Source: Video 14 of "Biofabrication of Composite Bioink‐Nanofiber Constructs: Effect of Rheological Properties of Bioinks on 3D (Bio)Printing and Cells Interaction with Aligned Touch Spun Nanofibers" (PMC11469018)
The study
The authors alternate layers of touch-spun, aligned polycaprolactone (PCL) nanofibers with 3D-printed bioink containing BALB/3T3 mouse fibroblasts, and compare inks with different flow properties (alginate, sodium carboxymethyl cellulose (SCMC), laponite and blends) and cells in plain culture medium.

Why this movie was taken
It is one of a set of live recordings of cell motility, one per ink. Here the ink is alginate blended with SCMC, as labelled in the opening frame. Imaging is unstained brightfield at 40× magnification, in a stage-top incubator (37 °C, 5% CO2), begun directly after printing, for a stated total of 24 h. The long dark lines are the fibers. The blue circle marks an area of interest, enlarged in the top-right inset. The opening frame has a clock (hh:mm:ss:ms) at zero; the last has none. The field and circle position differ between first and last frames; whether this is drift or a change of view is unsure. Scale bar 100 µm.

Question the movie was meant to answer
How do fibroblasts in this ink behave over time, in position, shape and relation to the fibers?

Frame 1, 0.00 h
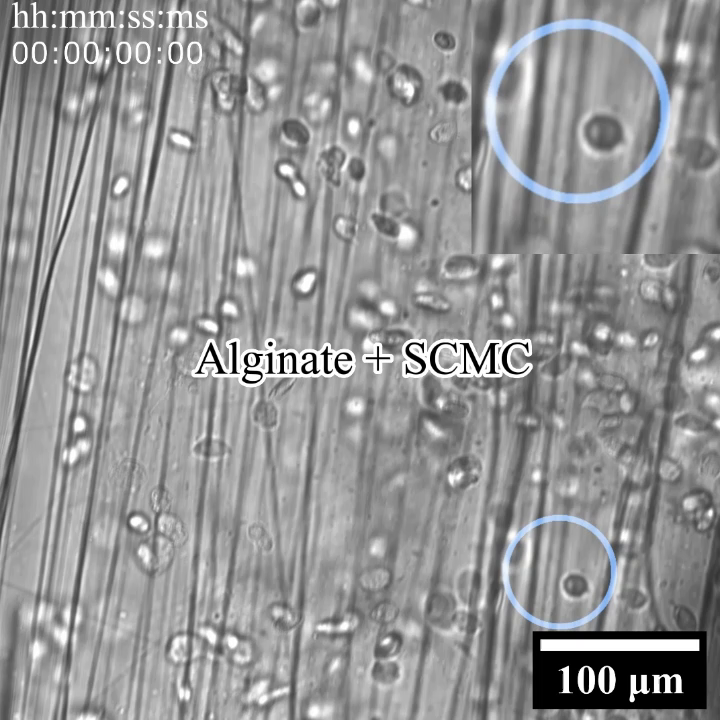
These BALB/3T3 fibroblasts have just been printed and show no sign yet of having gripped their surroundings: nearly all are round or oval, about 10-20 µm across, single or in small clumps. Fibroblasts are anchorage-dependent. Integrins bind adhesive proteins, actin-driven protrusions extend, and actomyosin contractility pulls the cell into a spread, migrating shape. Detachment before printing normally leaves them rounded, and rebuilding adhesions takes tens of minutes to hours.

The two materials offer them very different footholds. Alginate is bioinert and lacks recognition sites for cell adhesion receptors (PMC4195729); SCMC is also a polysaccharide without native integrin-binding sites, and mammalian cells lack enzymes to digest alginate, so the ink may both deny traction and hold cells in place. PCL has no such sites either, but it can adsorb adhesive proteins from serum, and in other systems aligned fibers direct fibroblasts to elongate and crawl along them. The recording therefore asks whether cells can reach the fibers through this ink and respond to them.

For now, the circled cell is compact, lying between fibers with only a tiny point on its margin and no extended protrusion. The few lens-shaped cells elsewhere do not consistently follow the fiber direction, so they are not evidence of guidance. Some cells look granular or faint, possibly damaged by printing, but cells lie at several depths and focus alters their brightness, so viability cannot be judged here.

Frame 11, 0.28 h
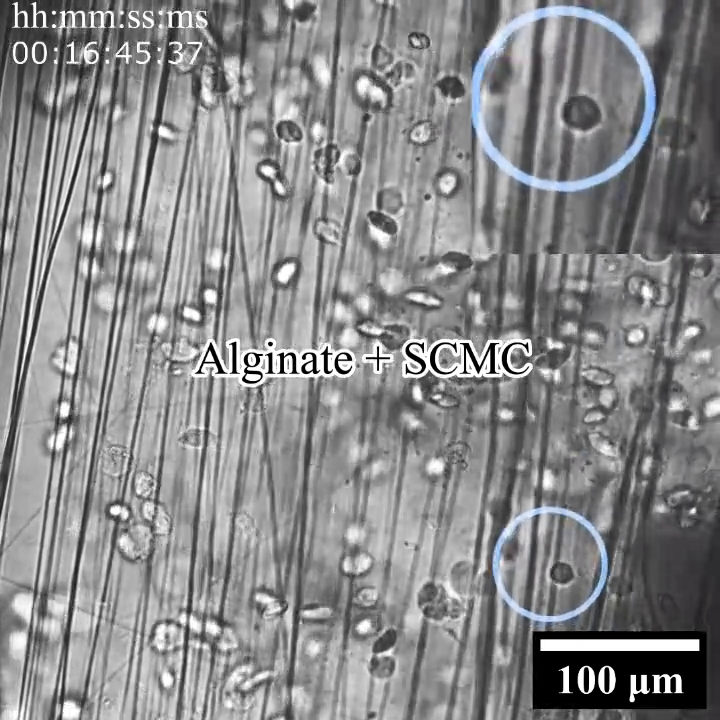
The fibroblasts are still unattached and are carried passively, with little sign of crawling. In the first three minutes cells and fibers jump together by about 6 µm as the focus sharpens, which is the stage or construct settling. After that the cells part from the fibers: by 0.28 h most have moved about 7-11 µm and a few nearly 20 µm, all toward the same side, while the fibers shift only about 4-5 µm. Neighbours keep their order and their rounded or lens-like shapes. Crawling fibroblasts would be expected to polarise and take separate paths, so the ink is probably creeping or settling after extrusion with the cells suspended in it.

The circled cell remains compact, but the gap to the neighbouring fiber has narrowed, suggesting that the ink is moving relative to the fibers. This is not evidence of attraction or attachment: the cell does not flatten against the fiber, and a changing focal plane can alter their apparent separation. The tiny point on its margin does not grow into a lasting protrusion. Seventeen minutes is early for spreading, so this does not yet show that the ink prevents adhesion.

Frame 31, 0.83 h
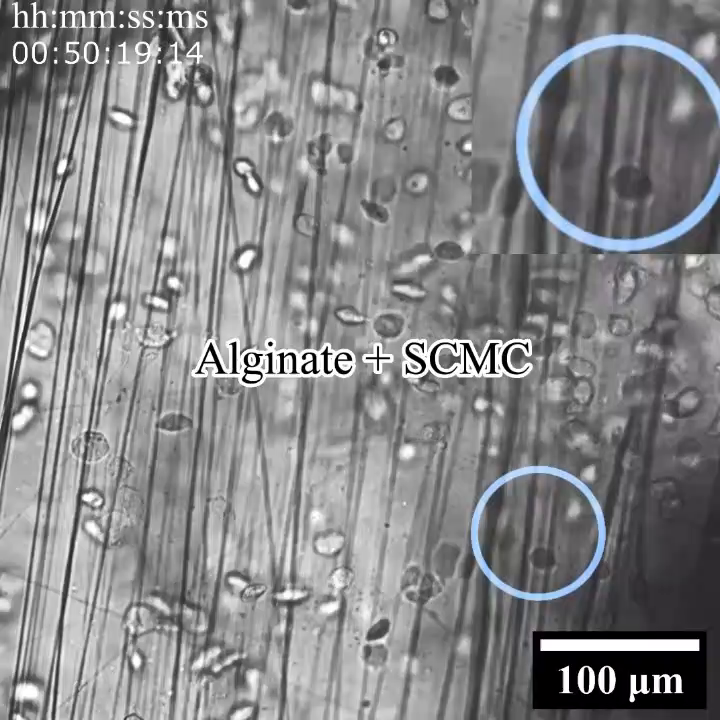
The ink is still creeping past the fibers and carrying the fibroblasts with it. Nearly all cells moved in roughly the same direction by 7-25 µm, while the fibers shifted only about 4-5 µm across their length, so I now think stage drift explains a minor part of the motion. The cells did not all travel equally: some moved about 10 µm, others 20-25 µm. That could look like individual crawling, but the shared heading and unpolarised shapes fit better with layers of ink shearing at different speeds, probably slowed near the fibers or base.

The circled cell moved about 15 µm and now overlies thin fibers. It briefly looked more angular around 0.56 h, then compact again, so there is no lasting spreading and no evidence of adhesion. A fibroblast gripping PCL should lag behind the moving ink and lengthen along the fiber, but this one does neither. Several clustered cells have faded to faint, granular outlines; moving out of focus or losing membrane integrity could both explain this.

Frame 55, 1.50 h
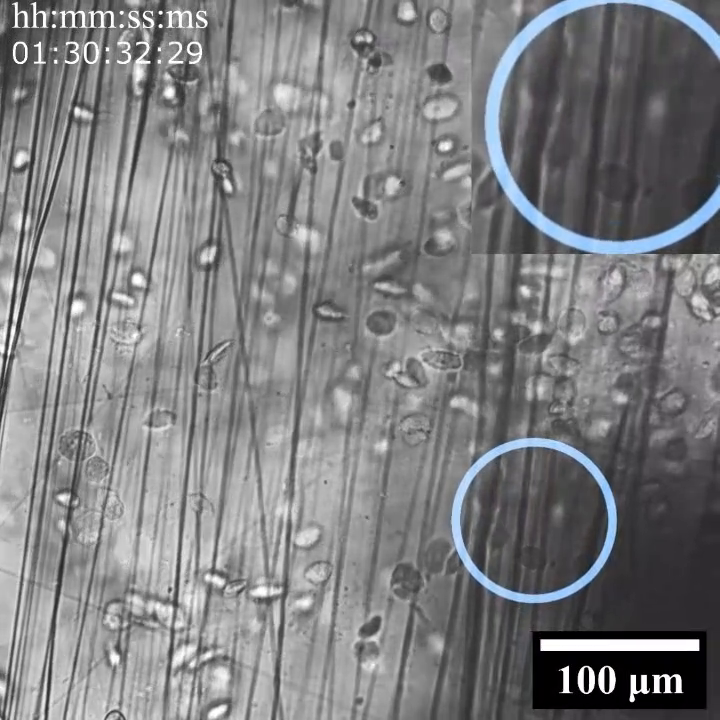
The ink still appears to be carrying the fibroblasts, but more unevenly and, for many cells, more slowly. They keep the same general heading: the fastest travel 16-20 µm in 40 minutes and the slowest about 5 µm, while the fibers shift by roughly 5 µm the same way. The slowest cells are therefore moving with the fibers, and the rest slip past them by up to about 15 µm. This fits a relaxing ink that shears at different rates in different places, although cells lightly caught on fibers could also lag.

The circled cell moves only about 6 µm. It looks somewhat broader and more angular from about 1.17 to 1.28 h, then compact again, so it has not begun lasting spreading. A neighbouring cell now sits beside a slightly bowed fiber, but that contact could be passive or only overlap in projection. The circled cell's fading accompanies a spreading shadow and says little about its health.

Two granular cells that had looked faint now appear darker and better defined, favouring changing focal depth over membrane loss as the cause of their earlier fading.

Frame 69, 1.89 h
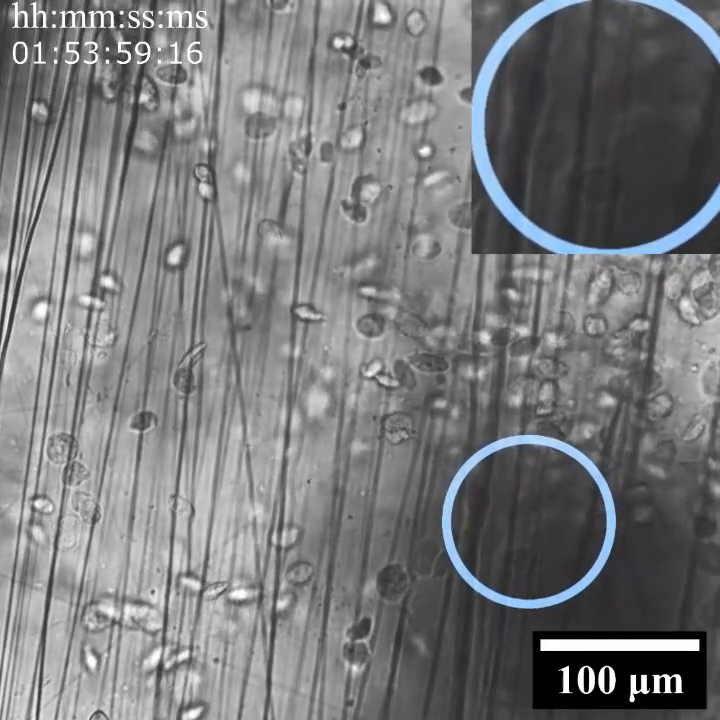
The ink is still shearing past the fibers and carrying the fibroblasts, with no clear sign of crawling. The fastest cells travel about 15-19 µm in 23 minutes while others move only 6-10 µm, all along nearly the same heading. The fibers shift by about 6 µm, so drift or fiber movement may account for most of the slower cells' displacement. Because the fastest cells exceed their earlier pace, my picture of ink simply relaxing to rest now looks too simple; continued swelling, water loss or settling could probably sustain the flow.

The circled cell moves about 5 µm, keeping its place relative to the nearest fiber, and its neighbour stays beside the bowed one. Both could be lightly held, but slow ink near the fibers would do the same, and neither visibly elongates before the deepening shadow obscures them. Elsewhere, a cell pair crosses toward a neighbouring fiber without stretching, arguing against a firm grip there. At nearly two hours, sustained spreading remains undetected.

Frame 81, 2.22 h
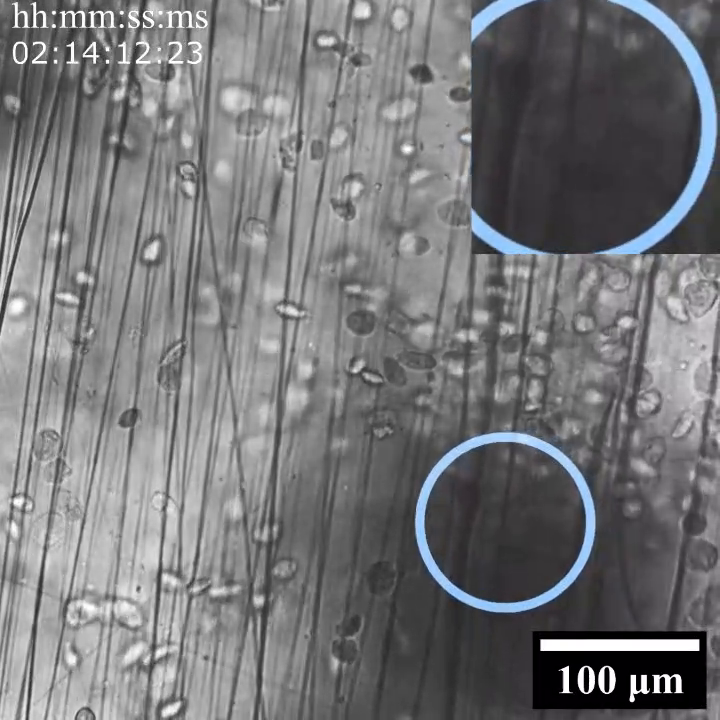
The ink is still shearing and carrying the fibroblasts along the same heading, but more slowly: the fastest now cover about 13-15 µm in 20 minutes, against 15-19 µm in a similar time before. The fibers shift by roughly 6 µm the same way, so the slowest cells, also at about 6 µm, are nearly stationary relative to them. That is where lasting contact with PCL could develop, yet these cells stay round or oval, so slow ink around the fibers explains them as well as adhesion does.

One apparent elongation is misleading. A round cell and a slender neighbour now overlap into a single spindle-like outline because the slender one drifted slightly farther, probably at a different depth; neither clearly spread.

The circled cell can no longer be resolved in the shadow, so the circle's 15 µm shift cannot be taken as its movement. Past two hours, other visible cells still show no sustained spreading, consistent with an ink offering few integrin-binding sites, though slow recovery from printing remains possible.

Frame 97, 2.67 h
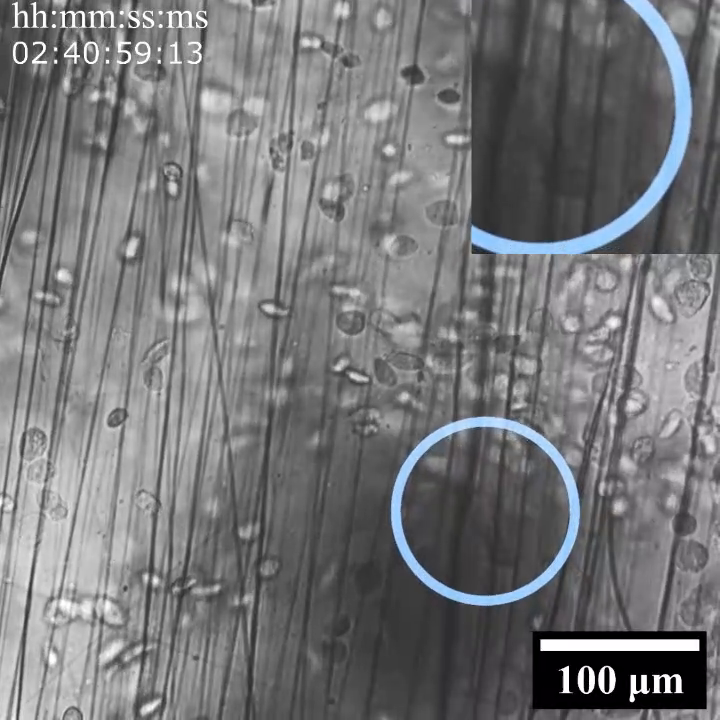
The ink is still carrying the fibroblasts past the fibers, but the shear is weakening. The fastest cells cover about 12-13 µm in 27 minutes, against 13-15 µm in the previous 20, while the fibers shift about 6 µm the same way. Net travel past the PCL is therefore at most about 7 µm, and many clustered cells move no farther than the fibers. This strengthens the case for a relaxing or stiffening ink, although pauses in flow remain possible.

Slower flow has not been followed by spreading: visible cells remain round, oval or lens-shaped, without lengthening along neighbouring fibers. Traveling with a fiber is thus still weak evidence of adhesion. The spindle-like outline noted earlier now reads as distinct slender and round cells, supporting overlap rather than elongation.

As the shadow thins, fibers reappear within the circle beside a faint rounded outline. It could be the tracked cell, still compact, but its identity and attachment remain uncertain.

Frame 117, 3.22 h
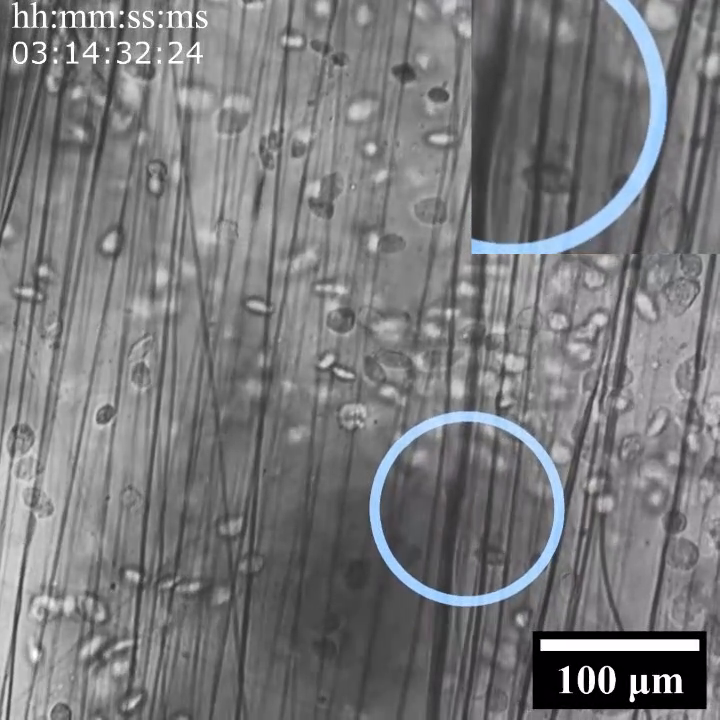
The ink is still creeping past the fibers with the fibroblasts in it, and the flow is probably slowing further: the fastest cells cover about 12-13 µm in 34 minutes, much the same distance as in the previous 27. The fibers move about 5-6 µm the same way. Motion depends on place, since neighbours share similar displacements: one side of the field outruns the fibers by up to 7 µm, while cells on the other barely part from them. Regional shear in the ink explains this better than individual crawling.

As the shadow thins, a cell sharpens within the circle, probably the tracked one. It is a compact oval, about 15 µm long, overlying fibers with its long axis across them. Contact guidance would predict the opposite orientation, so it may touch PCL but shows no response. The clearer outline probably reflects better light and focus, not spreading. Past three hours, other visible cells also remain round or lens-shaped, increasingly consistent with an ink that denies them adhesion.

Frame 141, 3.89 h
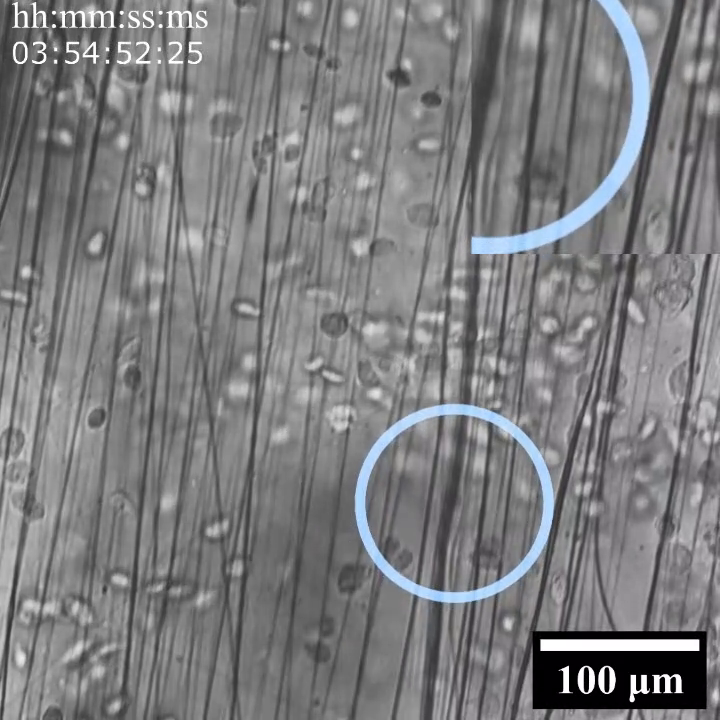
The ink is still shearing past the fibers and carrying the fibroblasts with it, and the flow continues to weaken: the fastest cells cover 8-10 µm in 40 minutes, while the fibers and the slowest cells move about 4-5 µm the same way. The fastest cells are mostly bright and refractile, reaching 8-10 µm, whereas darker cells rarely exceed 6-7 µm. The separation is not clean, because most bright cells are as slow as the dark ones. Brief focus shifts temporarily changed how some cells looked, so this contrast probably reflects depth more than health. Layers of ink sliding at different depths may therefore add to the side-to-side difference I stressed last time, with the slow cells probably nearer the fiber layer.

The probable tracked cell moves about 4 µm, essentially with its fibers, and remains compact. Its blockier outline varies with focus and does not lengthen along them. It could be lightly attached or simply held in slow ink. As the shadow thins further, other compact cells emerge nearby, also unspread. At nearly four hours, weak adhesion in this ink looks likelier than slow recovery alone.

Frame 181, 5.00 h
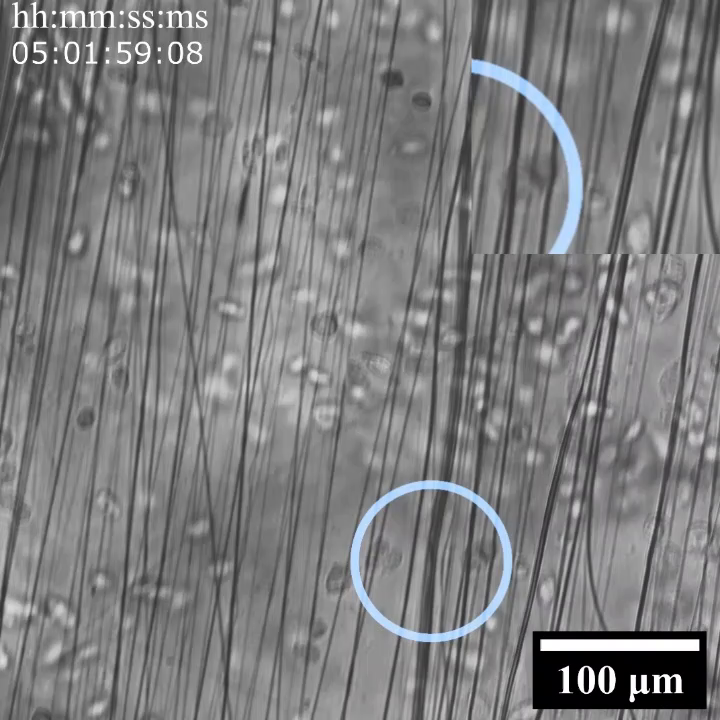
The fibroblasts still appear passively suspended while the ink's creep past the fibers weakens further. Most of the faster cells cover about 9-12 µm in 67 minutes, little more than in the previous 40, and the fibers account for about 5-7 µm of that. Net shear is thus only around 5 µm, with neighbours keeping their order and heading. The ink is probably approaching rest, through relaxation or stiffening.

Repeated focus shifts support the layered picture: bright cells resolve into compact outlines as the fibers blur, placing them off the fiber plane, where they still outrun many darker cells. Such cells may overlap fibers only in projection, without reaching PCL.

The circle is recentred and resized, but the probable tracked cell moves only about 5 µm, with its fibers. It looks angular between two fibers, yet its outline changes with focus and does not lengthen along them. It may be bridging or trapped there; adhesion remains unproven. At five hours, no visible cell shows sustained spreading or independent crawling.

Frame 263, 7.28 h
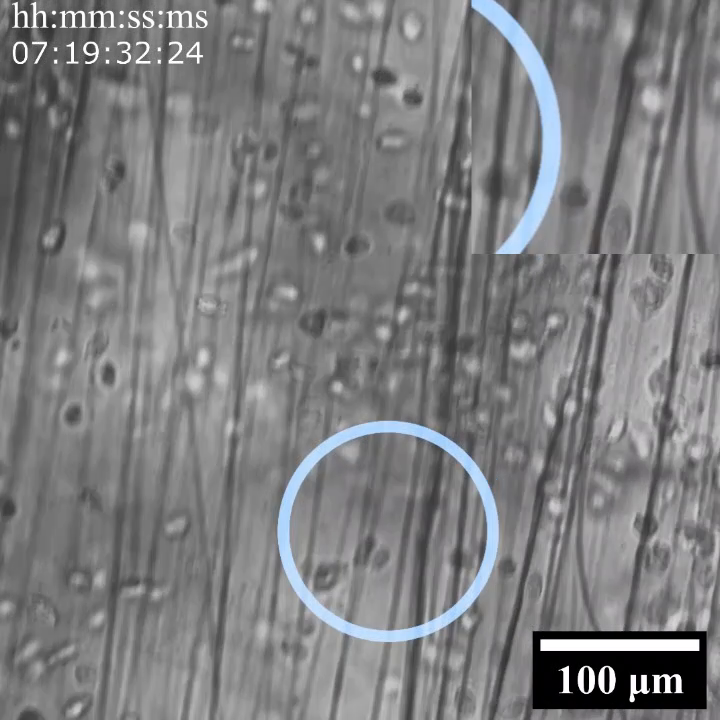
The fibroblasts are still being carried rather than crawling, and the ink is creeping only slightly faster than the fibers. Over 137 minutes the fastest cells cover about 14-15 µm and the fibers about 7 µm the same way, so the net slip is roughly 3-4 µm per hour, somewhat less than before. The residual flow could be slow relaxation, swelling or water loss.

The circle has widened to take in several compact cells. A closely apposed pair keeps its spacing and, like the darker cell beside it, moves about 6-7 µm, essentially with the fibers. Their crisper outlines recur whenever the fibers blur, so they reflect focus, not spreading. The angular outline I followed earlier may combine two overlapping bodies, which weakens my suggestion that one cell was bridging fibers.

Elsewhere, a rod-like outline about 30 µm long, faintly present at 5 h, lies across the fibers. It could be an elongated cell or a row of cells, but it shows no contact guidance. Past seven hours, slow recovery from printing is an increasingly weak explanation for the lack of spreading.

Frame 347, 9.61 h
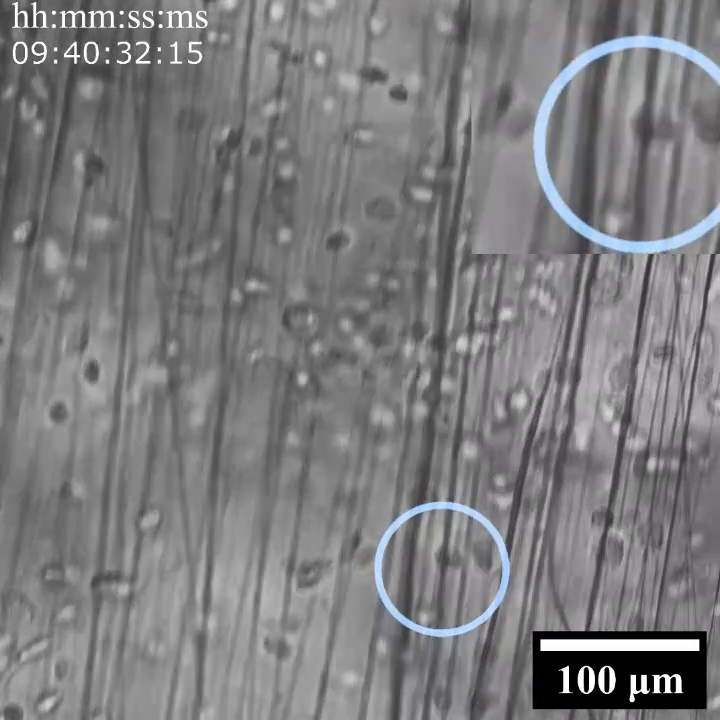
The construct has been displaced and deformed, and the fibroblasts have ridden along passively. Over the first two hours, motion stays slow: well-resolved cells cover only about 4-10 µm. In the last 23 minutes many then move another 8-17 µm in the usual direction, and the fibers move too. A stage shift could explain a uniform part, but fibers on one side travel about 25 µm against 10 µm elsewhere, narrowing one gap from about 56 to 44 µm. Ink shrinkage or a sudden slackening of the fiber layer could do this, so my view that the construct was approaching rest was too simple.

Contractile fibroblasts can draw fibers together in other systems, but cells here show no spreading or stretched contacts, making traction unlikely. The circle has returned to the compact bodies beside the thick fiber that it framed at 5 h. They still sit side by side over the fibers, and a neighbour has come about 8 µm closer, probably carried by the same deformation rather than crawling. The rod-like outline still lies across the fibers, without contact guidance.

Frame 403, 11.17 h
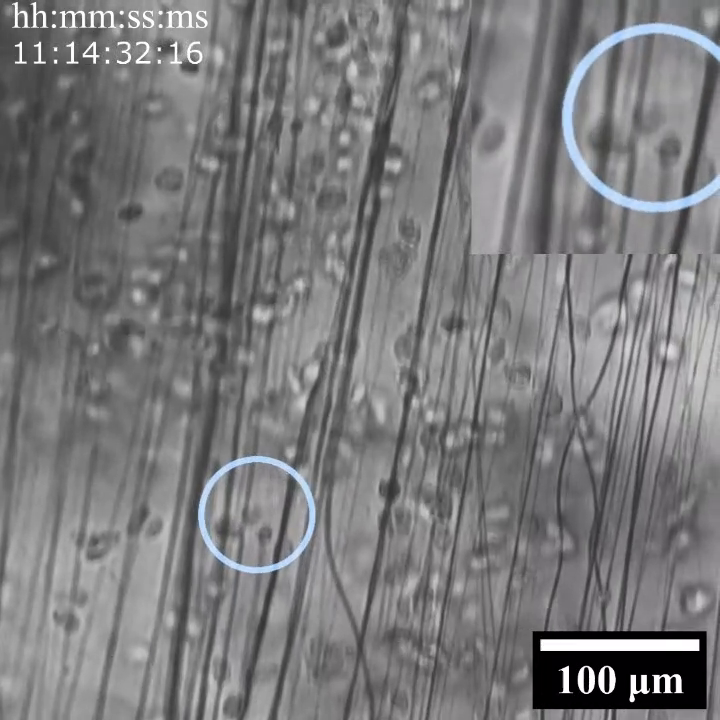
The construct has lurched again, and the fibroblasts ride with it rather than crawl. By 10.0 h, one set of fibers had moved about 55-60 µm toward neighbouring cells that shifted only about 15 µm, bunching the PCL layer until about 10.39 h. Between then and 10.78 h those lagging cells jumped about 100 µm, roughly twice as far as that fiber set, in two steps separated by a pause near 10.6 h, and most of the spacing reopened. Widely separated cells end the interval displaced about 130 µm in much the same direction, followed by slower drift.

A stage shift could supply the shared motion, but not the bunching and reopening. Reversal argues against permanent ink shrinkage, which I proposed last time; a slack fiber layer catching and slipping now seems likelier, and wavy, crossing fibers entering view fit that idea.

The circled group, probably the same cells, returns nearly to its earlier spacing and stays compact. It neither lengthens along the fibers nor stretches visibly between them, so passive entrapment explains it better than traction.

